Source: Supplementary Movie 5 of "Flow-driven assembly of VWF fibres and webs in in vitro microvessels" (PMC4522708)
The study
The authors build small vessels in collagen gel, line them with human umbilical vein endothelial cells, and stimulate the cells to secrete von Willebrand factor (VWF), a large adhesive blood protein. They test how vessel shape, flow, blood cells and ADAMTS13, the plasma enzyme that cuts VWF, affect the secreted VWF.

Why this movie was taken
It is the case in which VWF in a stimulated vessel was labelled with a polyclonal antibody before blood was perfused. The blood has normal ADAMTS13 activity. Only platelets are shown (magenta, antibody to CD41a); the VWF label, the endothelium and other blood cells are not shown in colour. Single panel, live fluorescence on an inverted microscope. The view looks like part of the paper's grid network of branching channels, but the caption says only microvessel. Live recordings in the paper were made at 1 to 5 frames per second; the exact rate, duration, flow direction and scale of this movie are not given.

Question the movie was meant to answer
When blood flows through a stimulated vessel whose VWF carries bound antibody, what do the platelets do, where, and how does this change over time?

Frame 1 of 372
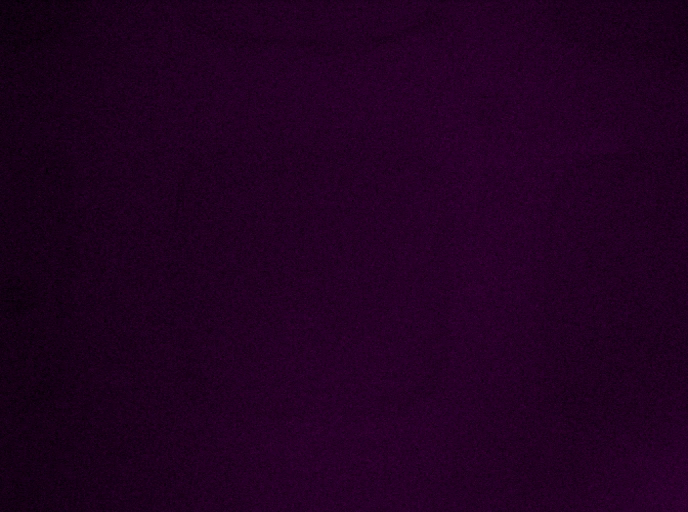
The system is a vessel network moulded in collagen and lined by human endothelial cells, which have been stimulated to release VWF. Endothelial cells normally store VWF in Weibel-Palade bodies. After secretion some multimers stay anchored to the cell surface, where flow can stretch them into strings. Stretching exposes A1 domains, which capture platelets through GPIbα, and unfolds A2 domains, which lets ADAMTS13 cut the strings and release what they hold.

Here the VWF, unseen in this movie, already carries polyclonal antibody when blood with normal ADAMTS13 arrives. The antibody could shield the cleavage site or crosslink strands, so that platelets persist and build up, or it could cover A1 and reduce capture. CD41a, part of integrin αIIbβ3, marks platelets whether resting or activated, so its signal reports where they are, not whether they are activated.

At this point platelets have not visibly accumulated on the vessel wall. Even brightened, the frame shows only a weak, diffuse glow, with faint curved borders that probably mark lumens running around collagen islands, and no distinct spots, strings or clumps. The glow may be background or unresolved platelets and label in the lumen, so the frame cannot tell whether blood has arrived. It serves as the baseline for any later adhesion.

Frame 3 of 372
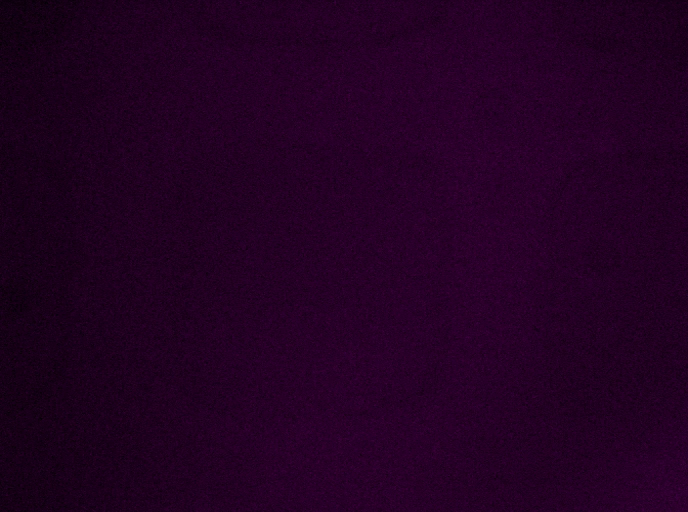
Platelets still have not visibly attached to the vessel wall: no spot, string or clump stands out from the noise, either in the lumens or along the faint borders of the collagen islands. The diffuse glow is slightly stronger than in the first frame, including over tissue between the channels. That could be the first labelled platelets or unbound CD41a antibody entering with the blood, adding out-of-focus light, but a rise this small and widespread could equally be a fluctuation in illumination, so it does not show that blood has arrived.

Only two frames have passed, probably a couple of seconds at most if the movie keeps the recording rate. The lack of adhesion therefore says nothing yet about whether the antibody on VWF blocks A1 or protects the strings from ADAMTS13.

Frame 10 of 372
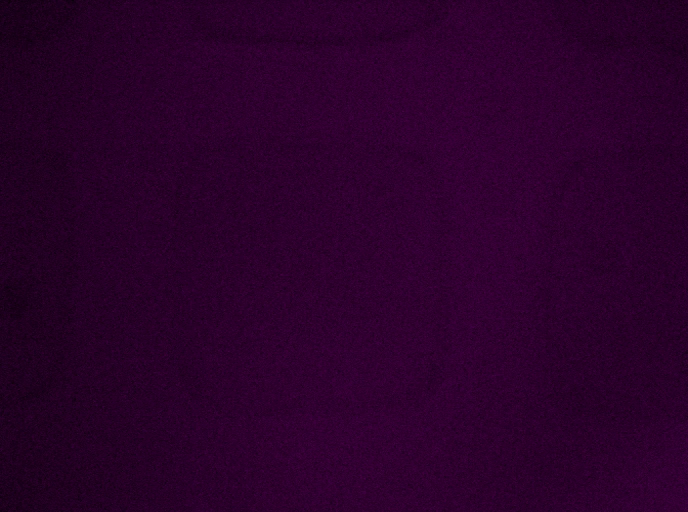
Platelets have still not visibly attached. No spot, string or clump persists in the lumens, at the branch points or along the walls. The glow rises and then falls back within this interval, over the collagen islands as well as the channels. Platelets catching on anchored VWF would instead leave localized signal that stays, so this is most likely fluctuating illumination or exposure. The small rise noted at frame 3 is therefore no longer good evidence of labelled blood entering.

The vessel layout is now clearer: a rounded, block-shaped collagen island with parts of others around it, separated by crossing channels, which supports the grid network. In such a network flow divides and rejoins at each junction, so the pull on VWF probably varies from place to place, and junctions and island corners are worth watching for first capture. Whether blood is already flowing, and what the antibody does to capture or cleavage, remains undetermined.

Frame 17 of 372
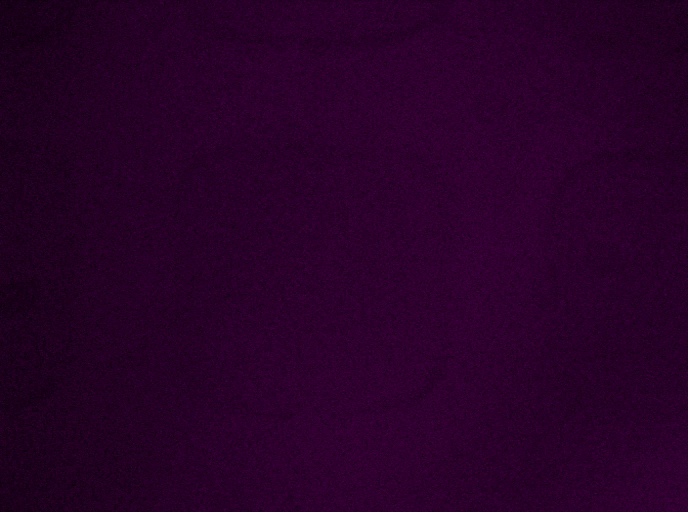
Platelets have still not built up visibly on the stimulated endothelium. Neither the walls nor the junctions around the collagen islands hold a lasting spot or string, so any captures so far are too few, too brief or too faint to rise above the noise. The channel between the central island and its neighbour glows slightly more than that neighbouring island, but it already did so by about the same amount in the first frame, and the channel on the other side shows no such contrast. Uneven illumination explains this better than platelets or labelled blood newly entering the lumen. The island borders sharpen and fade without a consistent direction, so they give no evidence of wall movement or adhesion.

The file shows each exposure two or three times, so only about seven new exposures have passed since the first frame, roughly 1 to 7 seconds if all were kept at the recording rate. Such a short lag does not separate blood that has not yet arrived from antibody blocking A1, or from ADAMTS13 cutting strings before platelets gather.

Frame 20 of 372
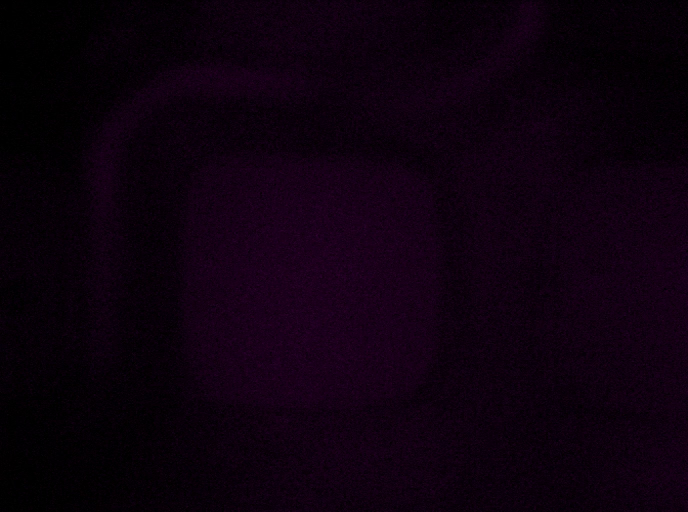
Blood has probably just entered the network. In three frames the lumens turn from about as bright as the collagen islands, or slightly brighter, to clearly darker, leaving the central island standing out. Red cells would do this by displacing the fluid already there and, through haemoglobin, absorbing light. The islands dim too, so illumination or exposure may also have changed, but that alone would not reverse the contrast.

A smooth ribbon narrower than the lumen runs along the channel beside the central island, bends around its corner, then fades and reappears curving into the next channel. Such a path fits a laminar streamline, where neighbouring layers of fluid pass a junction with little mixing. The ribbon could carry labelled platelets, unbound CD41a antibody or leftover fluid; a single frame gives no flow direction.

No individual spots or clumps appear, and the ribbon has not yet been shown to stay put. It is therefore not evidence of platelets adhering to VWF, although a blurred platelet-coated strand remains possible.

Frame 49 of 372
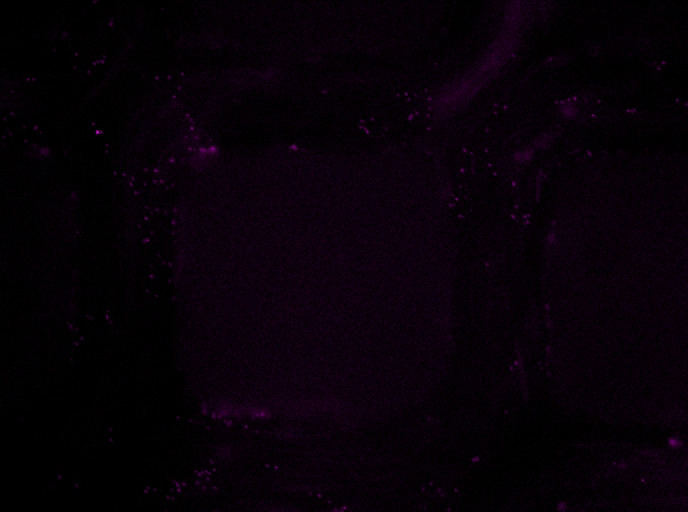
Platelets are now being captured and held on the stimulated vessel wall, mainly at island corners and nearby sidewalls. The clump at one corner of the central island and a patch along its opposite edge persist, while single platelets accumulate along the adjoining wall, many keeping their places from frame to frame. A row reaching from the corner into the junction looks like platelets caught on a stretched VWF strand, though VWF is not shown. GPIbα binding to A1 is the likely first hold, so the antibody has not abolished capture; whether it protects strings from ADAMTS13 remains open.

Blood is clearly flowing: platelets streak along the lumens, and one spot joins the island edge, then leaves. The ribbon shifts, vanishes and reappears, which favours a passing stream over a fixed strand.

Sharper focus between frames 25 and 30 exaggerates the onset, and earlier blurred frames may have hidden isolated platelets, but the later increase occurs in focus.

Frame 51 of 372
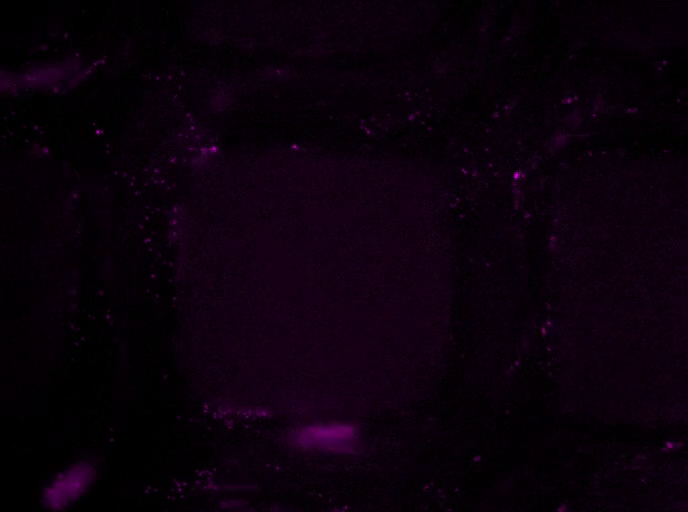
Large platelet-bearing masses are probably now travelling through the network with the blood. Three broad smears appear in the lumens that were absent two frames earlier: one beside the lower edge of the central island, one slanting through a nearby junction, and one in another channel. Each is far wider than a single platelet and stretched along its likely flow path, as a clump moving during the exposure would be. The masses could be platelet–VWF aggregates shed upstream or clumps already in the perfused blood. No detachment is seen, so they are not evidence of ADAMTS13 cutting. The curved ribbon has also vanished, and it may have been the blurred track of such a mass rather than the continuous stream favoured earlier.

Wall-bound platelets meanwhile mostly hold: the corner clump, the sidewall singles and the row at the island's lower edge remain, so their attachments withstand this passing flow. The row looks sharper, but that need not mean new capture.

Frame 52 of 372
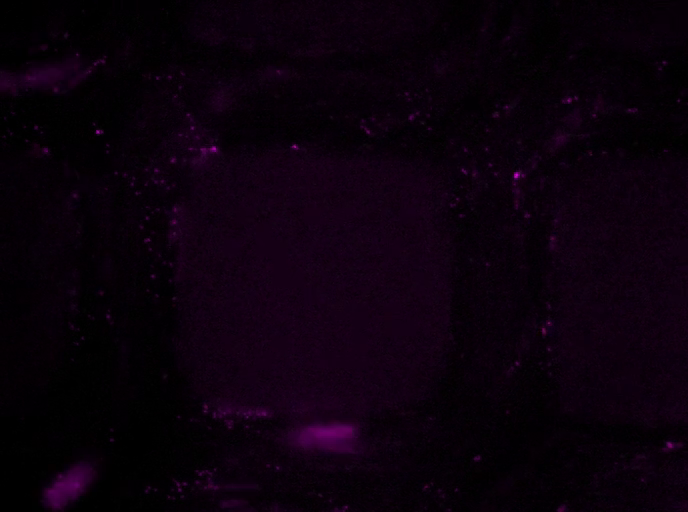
The system shows no new moment here: this is the preceding exposure of the vessel stored again. The three broad masses in the lumens keep their position, outline and length, and the thin streaks near the lower channel, probably passing platelets, repeat exactly, which blood-borne material smeared by motion would not do between separate exposures.

The wall-bound platelets at the island corner, along the sidewall and in the row on the central island's lower edge therefore look unchanged for a trivial reason, and give no independent evidence of firm adhesion. Nor can this frame tell whether the masses are travelling with the blood or are platelet–VWF aggregates tethered to the wall and drawn out by flow. Earlier exposures were also stored two or three times, so elapsed times taken from frame counts are too long by more than half.

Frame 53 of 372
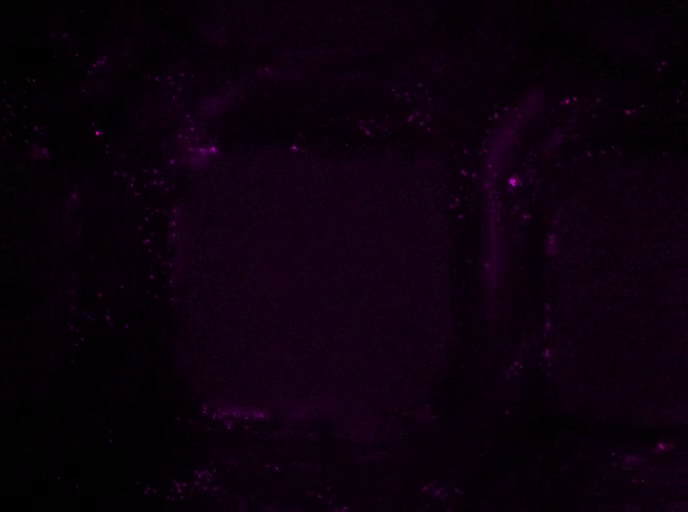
Large platelet-bearing masses were travelling with the blood: all three have left the view together, while platelets on the walls stay put. Tethered platelet–VWF aggregates in separate channels would be unlikely to let go within the same short interval. Whether the masses formed on VWF upstream or arrived in the blood remains unknown.

A long, faint ribbon now curves from the junction into the channel between the central island and its neighbour, with a weaker one near the opposite island corner. Each follows a likely streamline, so another aggregate probably smeared during the exposure, although a continuous stream is possible. Flow direction cannot be read.

The corner clump, sidewall singles and lower-edge row keep their places in a clearly new exposure, which is independent evidence of firm attachment. No shedding or cleavage is seen.

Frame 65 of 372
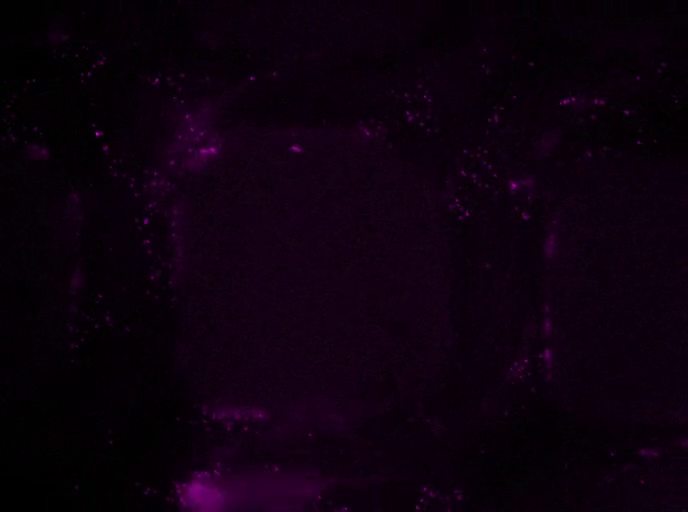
Platelet capture is outpacing loss, and deposits are growing mainly where platelets already sat. The clump at the central island's corner thickens over several frames and spreads into the junction with a hazy tail, while singles multiply at the opposite corner. Spots on the neighbouring island's wall merge toward a line, and a short row forms in the channel beyond. Arrested platelets probably add to capture on VWF, through αIIbβ3 bridging if activated. The row would fit a stretched VWF strand, unseen here. Net growth despite normal ADAMTS13 is consistent with antibody-protected VWF but does not prove it, because capture could simply exceed cleavage.

Aggregates also keep passing: the curved ribbon disappears, and brief streaks follow in other channels. A very bright mass with a long tail now appears in the lower channel, absent two frames earlier. It could be arriving and slowing at the adherent platelets there, or breaking away; one frame cannot separate these.

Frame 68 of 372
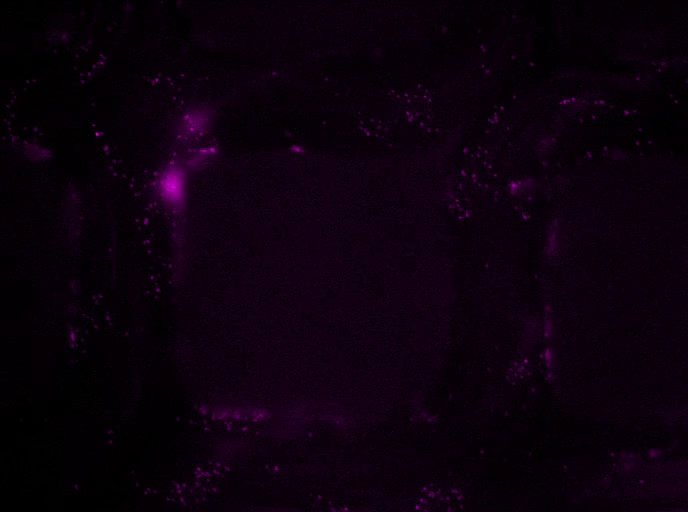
The large platelet mass in the lower channel has moved on without taking the platelets around it: where it lay three frames ago there is a cluster of separate spots, most of which were already in those places before the mass appeared. This favours an aggregate passing over adherent platelets, although its departure was not caught, and these platelets' bonds withstood the encounter.

A compact, bright mass now sits against the central island's sidewall, just past the corner, where only scattered platelets and faint wall haze lay before. It is less smeared than earlier travelling clumps, so it may be slowing or snagged on VWF strands, but only persistence would show that. Nearby, the hazy corner deposit has brightened and gathered into patches, probably platelets bound on strands out of the focal plane that flow is shifting.

Elsewhere the sidewall singles and the lower-edge row hold, so these attachments resist the flow. Whether antibody or fast capture preserves them against ADAMTS13 remains open.

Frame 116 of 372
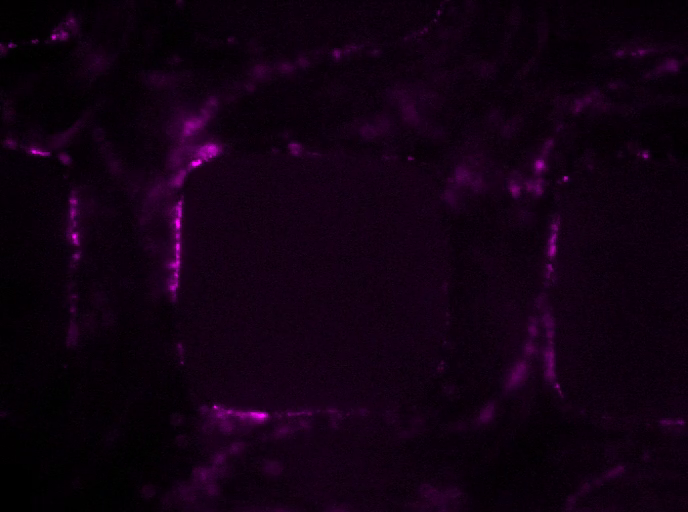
Platelets now mark strands bridging the junctions, probably VWF held at one or more points and drawn out along the flow. One beaded strand curves from the central island's corner into the next channel; others run past the neighbouring island's corner and leave its sidewall lower down as a fork. They persist from about frame 92, so the corner haze was adherent material out of focus.

Focus moved from scattered surface platelets to the sidewalls between about frames 80 and 89, so the singles' blurring is not loss and the strands' sudden clarity is not sudden assembly. Afterward, however, the neighbouring sidewall row lengthens, showing real growth.

The compact mass on the central sidewall slid away from the corner to the end of the wall row by frame 101, stretched past it at 104, and is gone by 109; a streak running on along the channel at 106 may be part of it leaving. Its bonds or tethers slipped and then probably gave way, while the row it crossed stayed. A larger mass at the neighbouring corner at frame 106 appears smeared beside the fork by 109, then leaves too. Both moved away from the upper junction, the likely downstream direction. The strands' survival despite ADAMTS13 fits antibody protection without proving it.

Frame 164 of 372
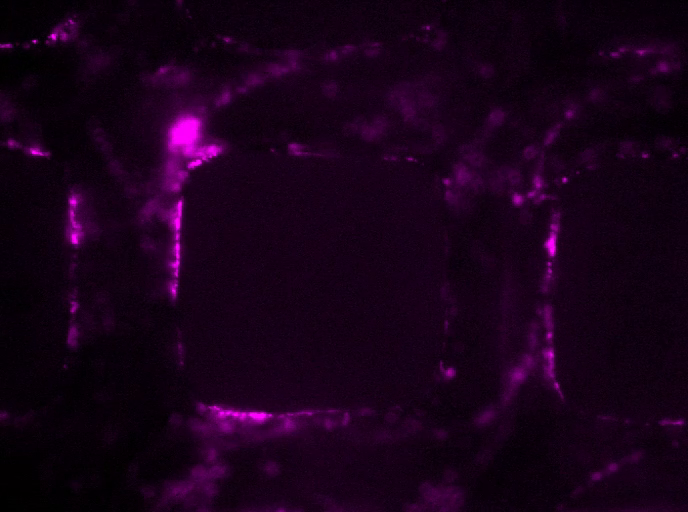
Platelet deposits keep growing on walls and strands, while larger aggregates catch, slip and partly break away. The beaded strand at the central island's corner persists and its base thickens. A bright mass lodged there by frame 123, was drawn out along the strand and thinned by about 159; at 161 a bigger one arrived at nearly the same spot and still sits there at 164. This corner probably snags aggregates repeatedly.

Another mass lands on the facing sidewall at frame 125 as a broad wedge. By the next exposure much of it has gone, with a smear trailing away from the junction, so flow probably tore material off. The remainder creeps the same way, splits, and is gone by about 154. The direction matches the earlier slides, suggesting downstream pull on slipping GPIbα–VWF bonds or extending tethers. That wall still carries more platelets than before the wedge landed, though one stretch is sparser, so loss was incomplete.

The lower-edge row extends, platelets line the far neighbour's upper edge, and the fork survives, its free branch still gappy. Retention still outweighs loss despite ADAMTS13, which fits antibody protection; without an antibody-free comparison, it cannot establish it.

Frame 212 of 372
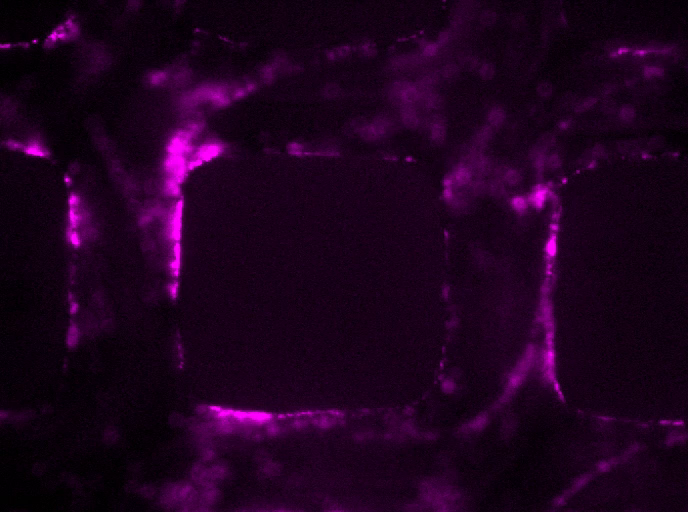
Platelet deposits are consolidating, and most of the large aggregate at the central island's corner has been held rather than passing on. It creeps from the junction toward the sidewall, spreads between about frames 180 and 196, and merges with the corner clump. One lump then slips on along the wall at frames 197–200, and its haze is gone by 202, leaving the corner slightly dimmer and the wall row brighter. This is the same direction as the earlier slides, and probably reflects flow pulling on slipping GPIbα–VWF bonds while new contacts form; αIIbβ3 bridging could then help hold what stays. A brief curved streak at frames 202–204 looks like another aggregate passing. The hazy patch on the strand at 212 is absent just before, so it is a separate new arrival.

Strands thicken too: the fork's free branch fills from beads to a nearly continuous cord, and the lower-channel strand gains beads and lengthens, as more platelets or bundling VWF would produce.

One strand behaves oppositely. The one curving from the neighbouring island's upper corner fades to scattered spots after about frame 188, while the clump at its base brightens. Breakage and recoil, ADAMTS13 cleavage or drift out of focus could each explain this, so antibody protection, if present, need not be complete.

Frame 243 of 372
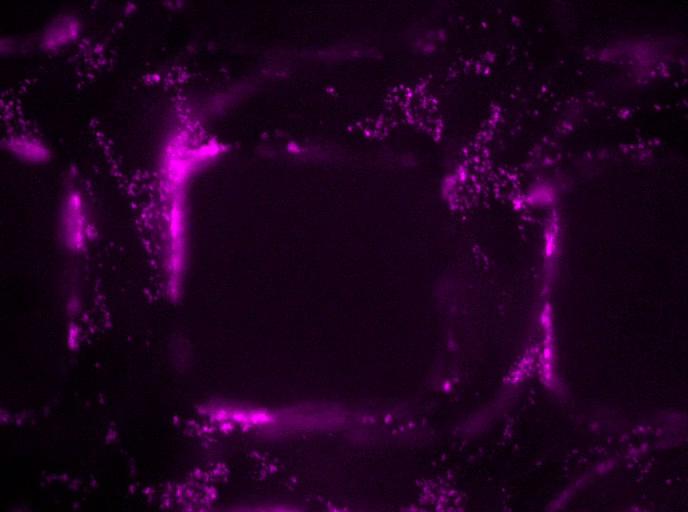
The vessel surface holds patchy colonies of single platelets that resist flow. A focus shift between frames 222 and 227, from mid-lumen toward the floor or roof, reveals them, so they did not arrive suddenly. Many match earlier haze, especially near junctions and corners, while parts of the channels stay nearly bare. Local shear or uneven VWF anchoring could cause this patchiness. From 227 to 243 most spots keep their places, indicating firm attachment with little net gain at this surface.

Just before the shift, the hazy patch on the corner strand disappears while the corner clump swells, so an aggregate probably slid into the clump. The strand now blurs, and the fork has sharp platelets at its base but a blurred far branch, suggesting that both cross the lumen away from this surface.

The neighbouring upper-corner strand is traceable again at frames 217–222, so its earlier fading was more likely focus or movement than cleavage. Antibody protection against ADAMTS13 remains plausible but unproven.

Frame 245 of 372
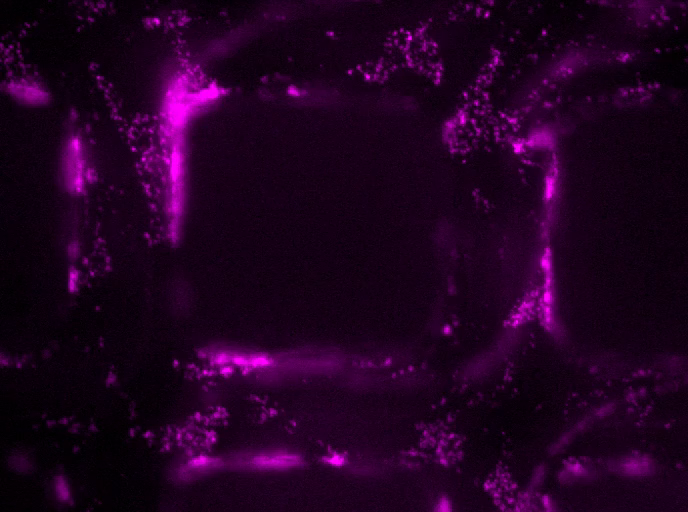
Platelet deposits repeat their pattern at the next row of junctions, which comes into view because the field moved along the network; the tissue itself did not shift, as the islands and platelet colonies keep their relative positions. The lower island carries platelets along its upper wall, with a bright clump farther along, and single-platelet colonies sit near the junctions at both ends. These deposits were outside the view, so they are not new captures.

The lower-channel strand can now be followed as it curves around the next island's corner, much as strands do at the central and neighbouring islands. This shared orientation suggests that junction geometry and flow set where VWF is stretched and platelets are caught, although VWF remains unseen.

The neighbouring upper-corner strand suddenly looks broader and brighter. In one frame, a passing aggregate smeared along it is more likely than growth, but strand movement or slight refocusing is possible. Elsewhere platelets hold, with no visible shedding or cleavage.

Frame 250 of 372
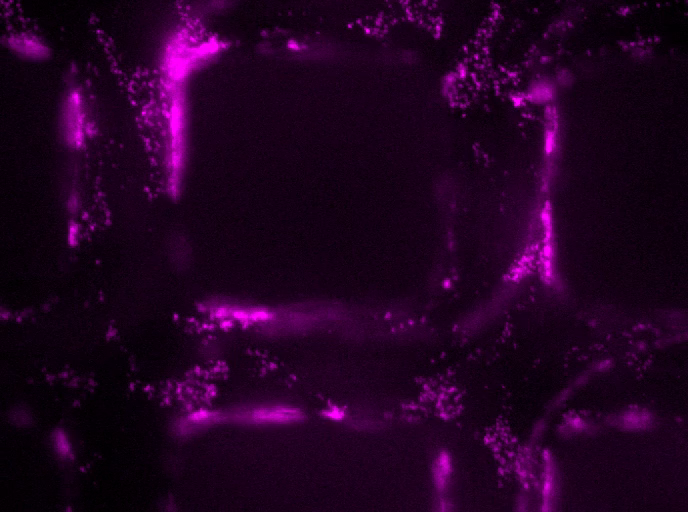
Attached platelets hold across the network. The corner clump, the wall rows and even the loose single-platelet colonies keep their relative positions as the view moves farther along, with the one streaked exposure caused by that move. The adhesive bonds therefore still withstand flow, with no visible net gain or shedding.

More of the next junction row is now in view. Platelets coat both facing sidewalls just past a junction, beside a dense colony, much as they do near the central island. These deposits were outside the view, so they are not new, but the repetition strengthens the idea that junction geometry, through local stretching of VWF or uneven anchoring, favours capture there.

At the neighbouring island's upper corner, the broad arc over the strand belonged to a single exposure and has gone, which fits an aggregate sweeping past. A faint, rounded, out-of-focus body now lies beside the bright clump at the strand's base, where none was evident before; it may be material that snagged there, from that aggregate or another. The brief broadening and fading therefore do not show ADAMTS13 cleavage, and the cord at the lower junction persists.

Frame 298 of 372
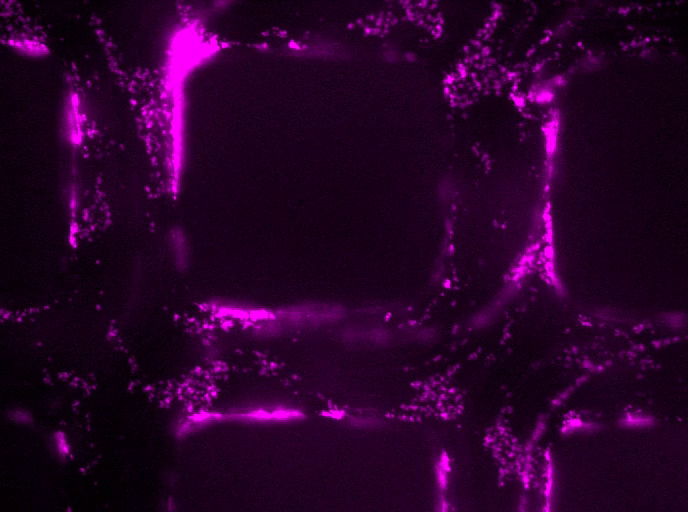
Platelet deposits continue to gain, mainly by thickening at sites already occupied. Focus sharpens between frames 258 and 266, so the crisper wall rows, and the thin line now resolved between two clumps on the facing sidewall, are not new assembly. In the steadier focus afterward, however, the central island's corner clump fills in and broadens, with its largest gain by frame 298, probably from an arriving aggregate or piled-up single platelets. The wall row below it widens yet ends at the same point, so platelets add to the deposit without its edge sliding on, as firm anchoring would produce. A hazy patch farther along that wall also strengthens, perhaps a small out-of-focus deposit.

Single platelets now form more curved rows through the right-hand junctions, consistent with capture on VWF strands aligned by flow, though VWF is unseen. The colonies, fork and lower-junction strand persist, with no clear loss. Retention despite normal ADAMTS13 still fits antibody protection, but rapid platelet supply could also outpace cleavage.

